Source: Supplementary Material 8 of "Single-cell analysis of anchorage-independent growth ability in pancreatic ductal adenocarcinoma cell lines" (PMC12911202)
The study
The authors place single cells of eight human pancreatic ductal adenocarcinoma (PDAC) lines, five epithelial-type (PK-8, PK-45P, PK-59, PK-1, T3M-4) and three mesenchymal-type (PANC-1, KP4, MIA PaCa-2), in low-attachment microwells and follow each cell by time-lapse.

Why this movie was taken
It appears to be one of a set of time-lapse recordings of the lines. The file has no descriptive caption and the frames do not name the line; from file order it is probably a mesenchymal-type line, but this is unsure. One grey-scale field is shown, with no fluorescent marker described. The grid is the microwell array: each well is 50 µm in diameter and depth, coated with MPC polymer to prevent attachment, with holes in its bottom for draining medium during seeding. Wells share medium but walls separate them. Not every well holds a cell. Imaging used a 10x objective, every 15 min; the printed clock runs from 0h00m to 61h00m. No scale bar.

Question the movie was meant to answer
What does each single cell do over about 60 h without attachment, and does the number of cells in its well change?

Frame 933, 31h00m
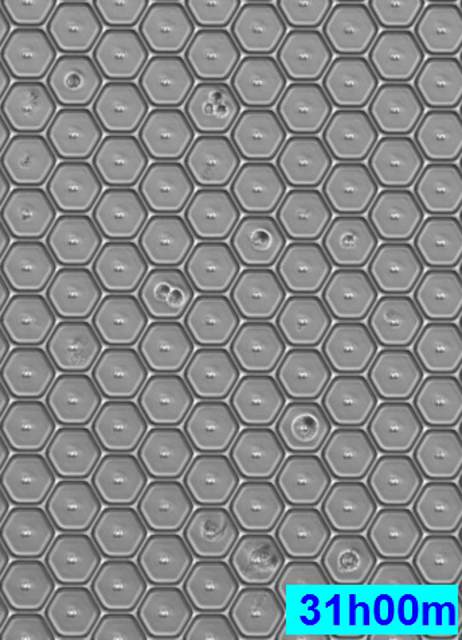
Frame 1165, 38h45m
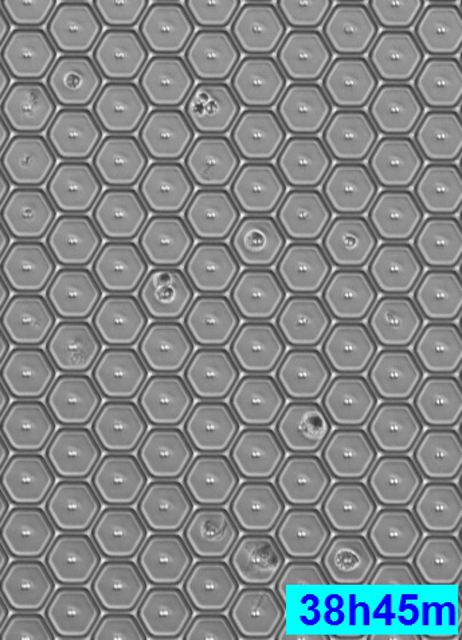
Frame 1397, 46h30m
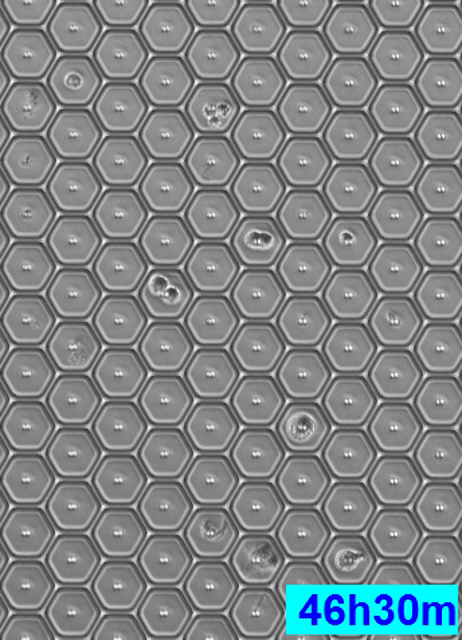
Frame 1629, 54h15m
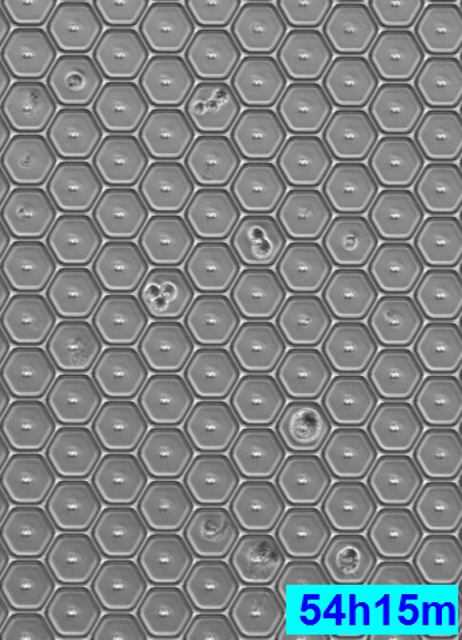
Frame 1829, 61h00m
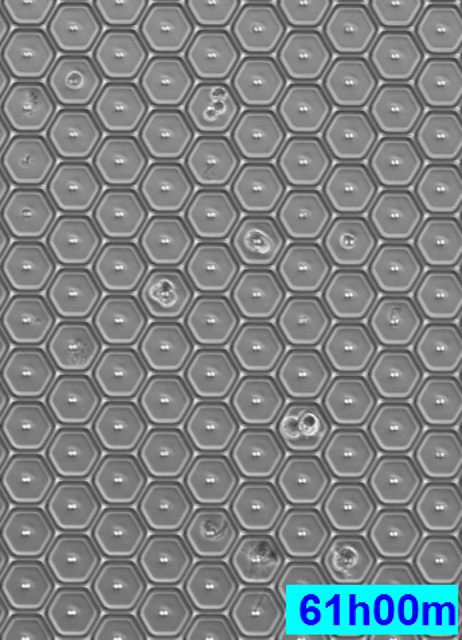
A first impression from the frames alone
A cell that apparently failed a multipolar division keeps growing and goes multilobed again about 28 h later. The notes record one round body at 32h00m, four lobes at 32h15m, three at 32h30m and one body at 32h45m. The sheets then show it single and widening to about 1.7 times its starting width, with a side lobe at 59h15m and two bodies at 61h00m; the notes record about four lobes at 60h30m. Two episodes about 28 h apart look like successive mitoses of an increasingly polyploid cell with extra centrosomes (inference). That interval is shorter than the roughly 41-43 h between divisions of the left-of-centre daughters, so failed cytokinesis would not have stopped the cycle, as a p53-dependent tetraploid arrest would. A stable count of one would then hide cycling. Violent blebbing is the alternative.

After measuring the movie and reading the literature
Floating cancer cell splits, rejoins, grows, lobes again
One floating pancreatic cancer cell briefly pinched into about four pieces, became one body again within half an hour, kept growing, and broke into lobes again about 28 hours later, which looks like a failed division followed by a second attempt, although no DNA or membrane marker was there to prove it.

The decisive tests, DNA, spindle and membrane imaging, cannot be run on these unmarked images, and the movie ends inside the second episode. What follows concerns one cell.

That cell, lower right of centre, is smooth and round at 32.00 h, has four similar lobes at 32.25 h, about three at 32.50 h and one smooth outline at 32.75 h. Wells around it do not change, so focus or splicing cannot explain it. Fitted diameter is 20 px early, 26 px just before, 26 px an hour or two after, and 32 px at 54-58 h. The second episode starts with a side lobe at 59.0 h, is very irregular at 60.0-60.25 h, and shows two bodies at 61.0 h. The observation is confirmed.

The best account is cleavage that regressed, then growth and another abnormal mitosis. The lobes are similar, leave no obvious parent body, and size is kept afterwards. A neighbour that blebs looks different, with ragged protrusions from a lasting body at many times.

Several measurements count against the stronger reading. The lobes account for only 60-75% of the earlier volume by eye. In MOESM9 a similar multi-lobed frame resolves into just two cells, so a multipolar spindle is not shown. A MOESM6 cell enlarges without ever lobing, so growth alone does not show cycling. The final two bodies hold about half the earlier volume, so death is possible. The 28 h interval against 41-43 h in one other clone says nothing firm about p53 or cycle speed. The interpretation is partly supported.

In other movies the full sequence appears in 0 of 19 wells followed at every time point. Splitting and return to one outline is clear in 2 of those 19: in MOESM9, two bodies for about 13 h and one from 49.75 h; in MOESM7, a split near 43 h merging by about 47-48 h. Neither shows a clear second lobed episode. Three further wells are ambiguous. Single-plane views cannot exclude stacking, nor tell regression from re-fusion.

The paper reports end-point counts, treats one cell as non-proliferating, and does not mention merging; Fig. 3 shows end points only. The image of Fig. 1, on epithelial lines, was not opened. Cycling without completed cytokinesis in suspension is known (PMC3741384), as is multipolar division after cytokinesis failure (PMC6721694; PMC9957731). What remains new is one example in a floating PDAC cell and a caution: 3 of 25 wells followed split and returned to one outline, so a count of one need not mean no division was attempted.

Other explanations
1. Cytokinetic blebbing in a bipolar division that then failed (about 25%). For: MOESM9 multi-lobed frame gives two cells. Against: four well-rounded similar lobes. Still a failed division.
2. Blebbing outside mitosis (about 10% for episode 1, about 20% for episode 2). For: the lower-right cell blebs repeatedly and goes violently irregular at 58-58.75 h; lobes leave 25-40% of volume unaccounted for. Against: that cell throws ragged protrusions from a lasting body at many times; the target does it twice.
3. Daughters complete but stacked, compacted or re-fused (about 15%). For: the left-of-centre cluster merges in outline late; single plane. Against: one circular outline for about 24-26 h at little changed diameter. Re-fusion of complete daughters cannot be told from regression.
4. Death at the second episode (about 20% for that episode). For: extreme irregularity and a small bright particle outside the well at 60.0 h, and halved volume. Undecided, movie ends.
5. Focus, frame or encoding artefact (under 2%): wells unchanged, several time points.

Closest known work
NEAREST OPENED: PMC3741384 (opened). Cells with a suppressed G1 checkpoint pass several cell cycles in suspension without finishing cytokinesis, becoming bi- and multilobed; some lose the constriction and become binucleate on re-attachment. Same: cycling despite unfinished cytokinesis without adhesion. Different: lobes persist there, here they vanish within 30 min; not PDAC.
PMC6721694 (opened): live imaging of MGC-803 and MCF-7; polyploid cells from cytokinesis failure or fusion go on to multipolar divisions, rare spontaneously, raised by heat. Same proposed sequence; attached cells, other tumours.
PMC9957731 (opened): polyploid giant ovarian cancer cells with successive multipolar endomitoses, proved with H2B, tubulin and FUCCI. Same kind of event; different tumour.
PMC6702736 (not opened, abstract): detachment blocks abscission and gives tetraploid fibroblasts.
PMC4891019 (not opened, abstract): cytokinesis regression and multipolar mitosis after chrysotile.
LEFT AS NEW: one unmarked example of the sequence in a single floating PDAC cell, and 2 further split-then-merge wells in the same data set. No paper on this was found in 7 searches.

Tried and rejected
Threshold segmentation against an empty-well template traced only part of the cell; areas and solidities discarded, circle fit with overlay used instead and not used for lobed frames. Lattice detection missed wells, so wells were picked and screened by eye, not exhaustively, and without a blind count. First crop missed the target. Fig. 3 KP4 panel did not identify the movie. The 28 against 41-43 h comparison was rejected as evidence about p53 or cycle speed. The idea that enlargement shows cycling was weakened by a MOESM6 cell that enlarges without lobing.

